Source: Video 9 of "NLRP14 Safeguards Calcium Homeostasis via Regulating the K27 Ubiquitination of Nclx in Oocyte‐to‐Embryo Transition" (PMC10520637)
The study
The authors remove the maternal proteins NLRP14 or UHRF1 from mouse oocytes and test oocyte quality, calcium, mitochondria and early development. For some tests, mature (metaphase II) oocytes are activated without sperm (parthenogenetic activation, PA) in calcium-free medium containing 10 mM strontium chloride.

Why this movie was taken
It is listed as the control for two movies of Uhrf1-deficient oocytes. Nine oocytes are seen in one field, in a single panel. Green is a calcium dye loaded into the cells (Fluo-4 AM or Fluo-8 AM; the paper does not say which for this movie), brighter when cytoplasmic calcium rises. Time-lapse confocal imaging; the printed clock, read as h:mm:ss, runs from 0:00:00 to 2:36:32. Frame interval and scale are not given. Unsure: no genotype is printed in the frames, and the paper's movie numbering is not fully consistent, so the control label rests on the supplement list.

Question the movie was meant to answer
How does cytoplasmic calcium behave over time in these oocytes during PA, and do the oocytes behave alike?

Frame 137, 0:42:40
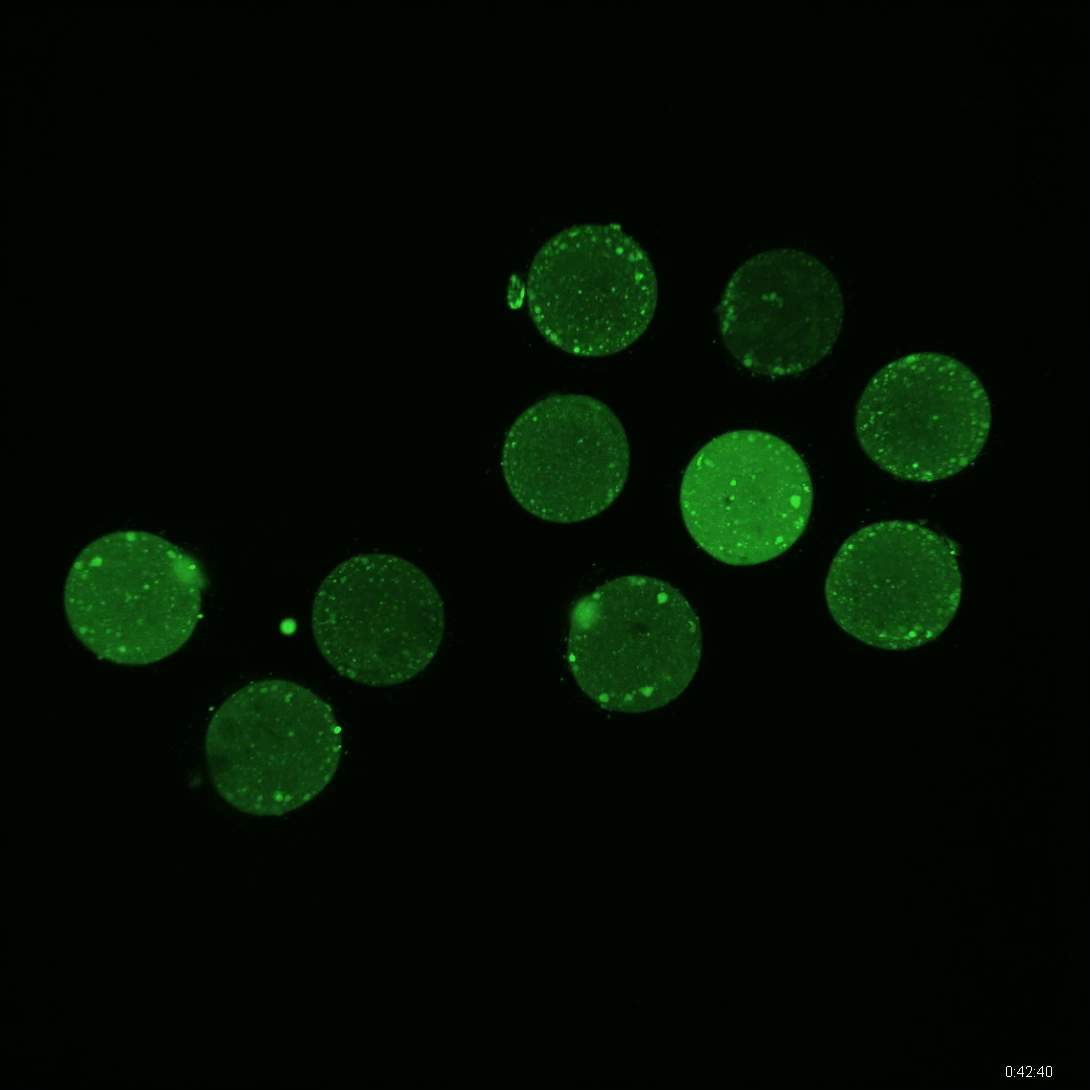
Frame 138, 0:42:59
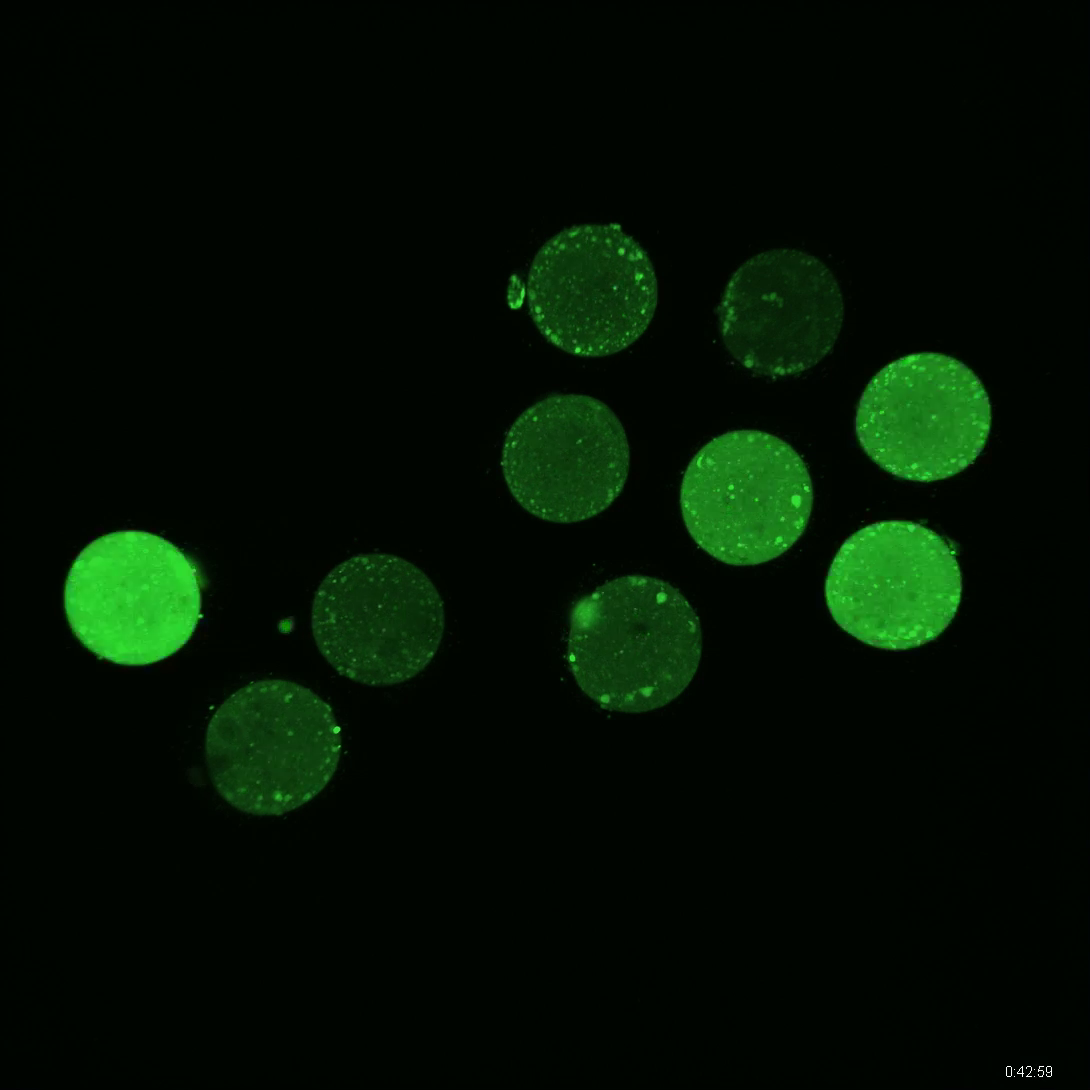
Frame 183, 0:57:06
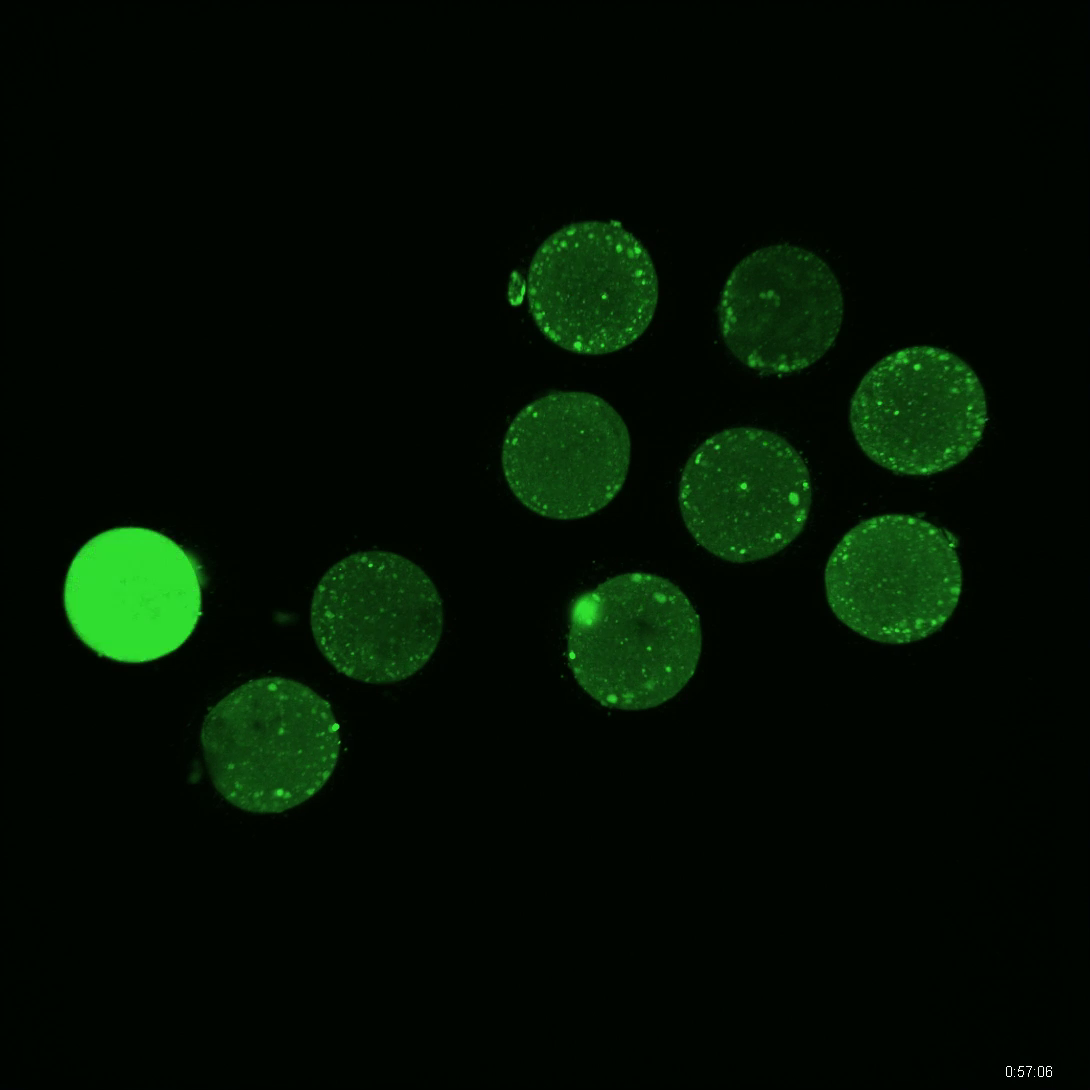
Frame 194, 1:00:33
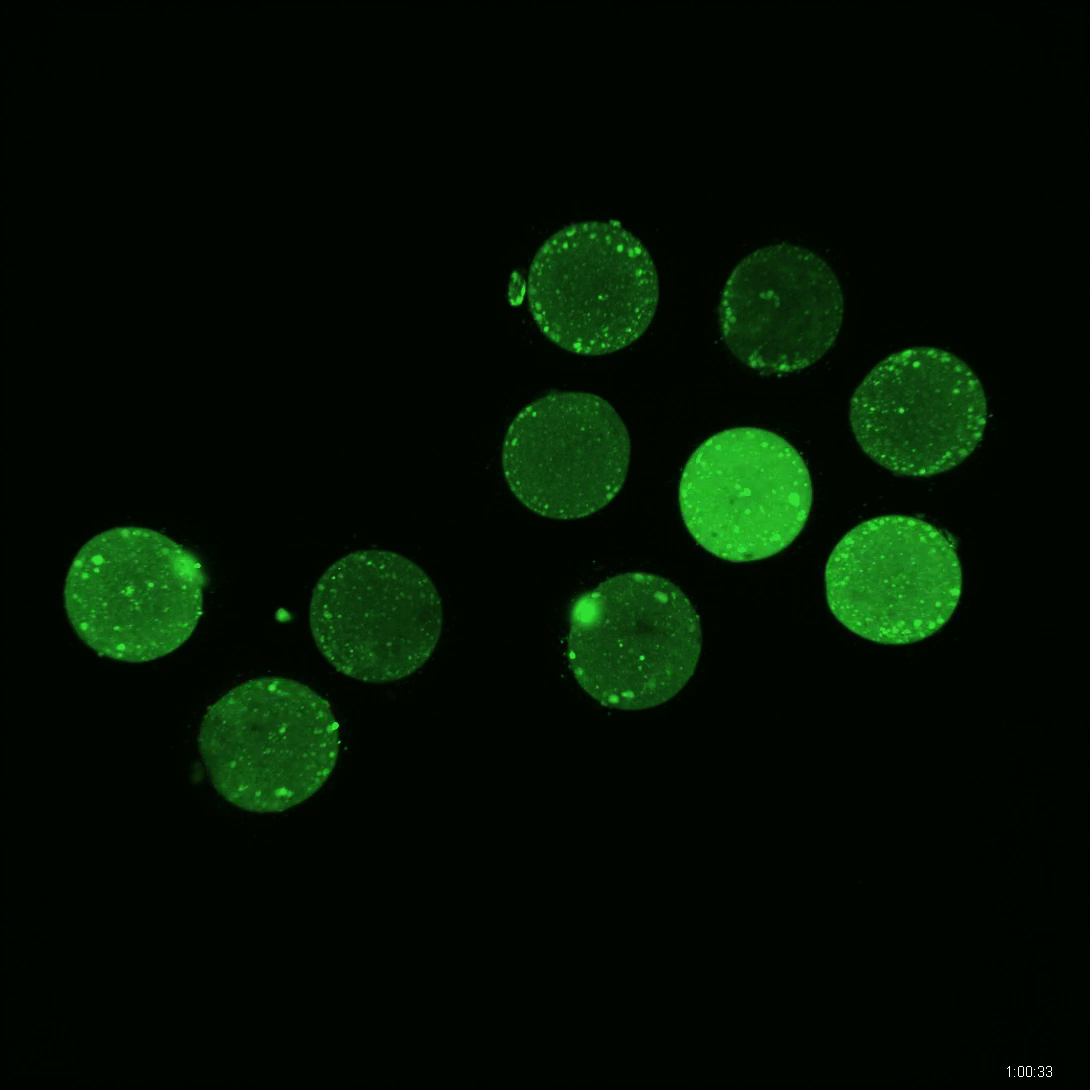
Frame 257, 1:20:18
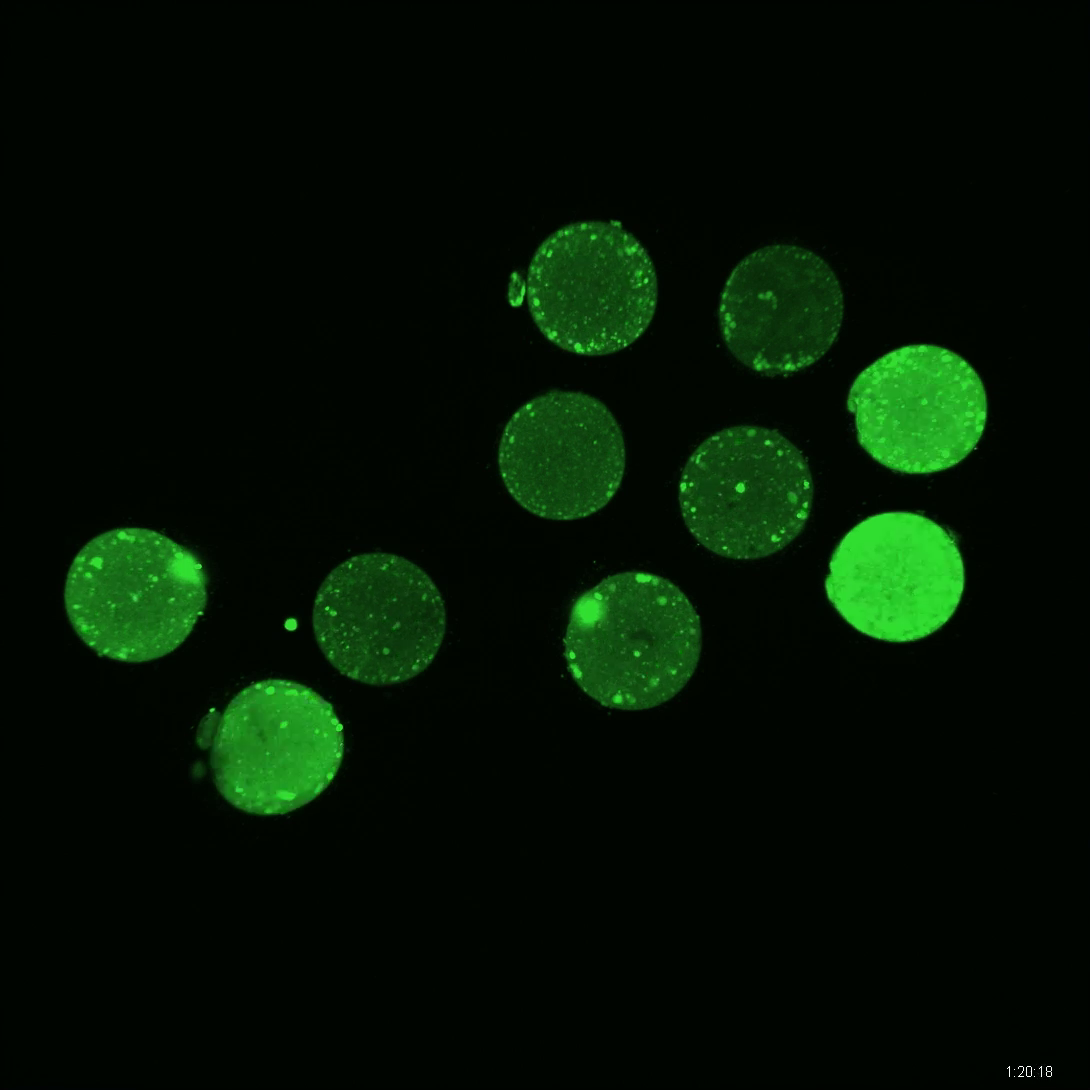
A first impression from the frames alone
Pauses lengthen in proportion to elapsed time, so onsets are nearly evenly spaced on a logarithmic clock. Noted onsets in the upper outer-edge oocyte are 0:33:15, 0:42:59, 0:52:04, 1:03:22, 1:18:07, 1:36:17, 1:57:00 and 2:22:25. From 0:42:59, each onset time divided by the one before is 1.21 to 1.23, while late releases stay about two and a half minutes long. The lower outer-edge oocyte gives about 1.34 to 1.49 and the one beside the leftmost about 1.5 to 1.7, so slowing with elapsed time is broader though less regular. This is not simple run-down toward a stop: it suggests a threshold approached ever more slowly, for example by decaying strontium entry, store refilling or IP3R1 sensitivity. It predicts the next onset at about 2:54, after the movie ends, so the final quiet in this cell need not mean cessation. The clock zero may not be strontium addition, so the exact law could be accidental.

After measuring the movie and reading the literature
Strontium-driven calcium pulses in mouse eggs slow down
Calcium pulses in most strontium-activated mouse eggs come further and further apart; one of nine firing control eggs spaces its last seven pulses almost evenly on a logarithmic clock, but the others do not and two stop early.

What could not be tested comes first. The paper does not say when strontium was added relative to clock zero, the film ends before the predicted next pulse, no second matching control movie exists, and nothing measures stores, entry or receptor sensitivity. The mechanism is therefore open.

Mouse eggs bathed in strontium fire repeated whole-cell calcium pulses. The first reader saw one egg at the right edge slow so regularly that each pulse time is about 1.22 times the last. The timing is real: I recovered the same onsets, saw the pulses viewed arrive within one frame and found no clock jumps or repeated frames. Six successive ratios lie between 1.212 and 1.233. They are not exact: the misfit, 0.41 min, exceeds frame sampling, and gaps that grow by a fixed amount fit and forecast this egg about as well. Earlier ratios of 2.21 and 1.29 were left out.

The rule holds this evenly in one of nine firing control eggs, and in 3 of 20 eggs across Videos 9-11. Slowing itself is broader: upward in all 20 eggs tested by rank, 17 of them in movies labelled Uhrf1-deficient. In the control movie, six of nine firing eggs lengthen throughout after the first onset, the right-edge egg does so later, one is irregular and one shortens. The last two then fall silent for 82 and 108 min, when their ratios predicted firing. So arrest occurs, and the right-edge egg's final 14 min of quiet says nothing either way. At the same clock time gaps range from 5 to 49 min, so elapsed time alone does not set the pace.

Some measurements favour a ratio rule. It has the lower penalised score than fixed-amount growth in 10 of 17 eggs. In forecasts it is better in 10 of 20 eggs, but its typical error is larger (median 1.94 against 0.96 min). Geometric slowing peculiar to each egg stays undecided.

I read this as ordinary slowing that varies between eggs. Dye accumulates heavily, even in the silent egg, so resting signal is not a calcium measure.

The paper plots slowing without discussing it in the passages read: Fig. 6D control #2 is movie cell c10, and Fig. S5 has another example; Fig. 4G controls are fairly even. Fig. 6D control #1 shares five onsets with cell c8 but has a peak near 99 min that c8 lacks; it may be another egg. The nearest paper opened describes a long first strontium rise followed by sparse, variable pulses. What is left is a numerical description of three eggs.

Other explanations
1. One proportional law with the clock start as origin: suits UR, Video 10 i and Video 11 c (3 of 20); contradicted by ratio drift, unequal ratios, and arrest in 2 of 9 firing controls. About 0.03 as a general rule.
2. Geometric slowing with a cell-specific rate and origin: by rms it beats linear lengthening (same parameter number) in 11 cells, loses in 8, ties in 3 of 22. Undecided; about 0.1 to 0.15.
3. Gaps growing by a fixed amount per pulse: rms 18 v 25 s in UR; better overall in held-out error. Undecided against 2.
4. Dye accumulation as calcium buffer: resting signal rises about 4-7 fold, even in the silent cell (16 to 75). Final brightness does not predict pulse number (rho 0.35, p 0.36, n=9), a weak test. About 0.15 as main cause.
5. Meiotic exit lowering excitability: a polar body shows beside UR, yet UR fires at 117 and 142 min. Not excluded as a modulator.
6. Imaging artefact: clock jumps and repeated frames excluded for onset times, drift and clipping not limiting. Light dose or temperature not excluded.
7. Store refilling, strontium entry or IP3R sensitivity as the pacemaker: none measured. PMC5891639 argues against store content for PLCzeta.

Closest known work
Nearest: PMC10754276 (opened). Mouse eggs in Sr2+ with EGTA show a prolonged first transient, then lower-frequency oscillations, mean gap 20 min 40 s ± 11 min 20 s, n=15. Same: stimulus, long first rise, sparse and variable later pulses. Left as new: only the gap-by-gap description, in particular the near-constant ratio in 3 of 20 cells here; no such law in the passages read.
PMC10741559 (opened, a check, review): sperm- or PLCzeta-driven oscillations slow or stop in Ca-free medium; TRPM7/Cav3.2 loss lowers frequency. Same: slowing without influx. Differs: not strontium.
PMC5891639 (opened): Sr2+ sensitises IP3-induced release and, citing earlier work, does not down-regulate IP3Rs; cytosolic calcium proposed as pacemaker for PLCzeta.
PMC7429721 (opened): SrCl2, same microscope model; about 2 min pulses, ten to twenty minute rests, 5-6 h. No lengthening law found.
PMC7846092 (opened): ATP and Sr2+ oscillations; PMC10153198 (opened): zinc and SrCl2 rises. Neither passage set has an interval law.
PMC8601230, PMC6694115, PMC6423007: search listing only, not opened.

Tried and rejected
Misplaced regions redone. A baseline-threshold detector gave spurious early crossings, replaced by a log-step detector checked on plots. Videos 3 and 4 onsets not used: stepped traces with simultaneous first jumps in most cells. Origin shifts of -30 to +30 min: UR evenness is best near 0 to 5 min, falling off either side. Dye brightness v pulse number: no relation in nine cells. My earlier idea that UR's scatter is at the sampling limit was wrong: 0.41 min against 0.11 min. The forecast next UR pulse (174.5 or 169.8 min) lies after the film ends, so is untestable. The idea that faster growth rather than a stop ends firing is dropped: top and mid stop.

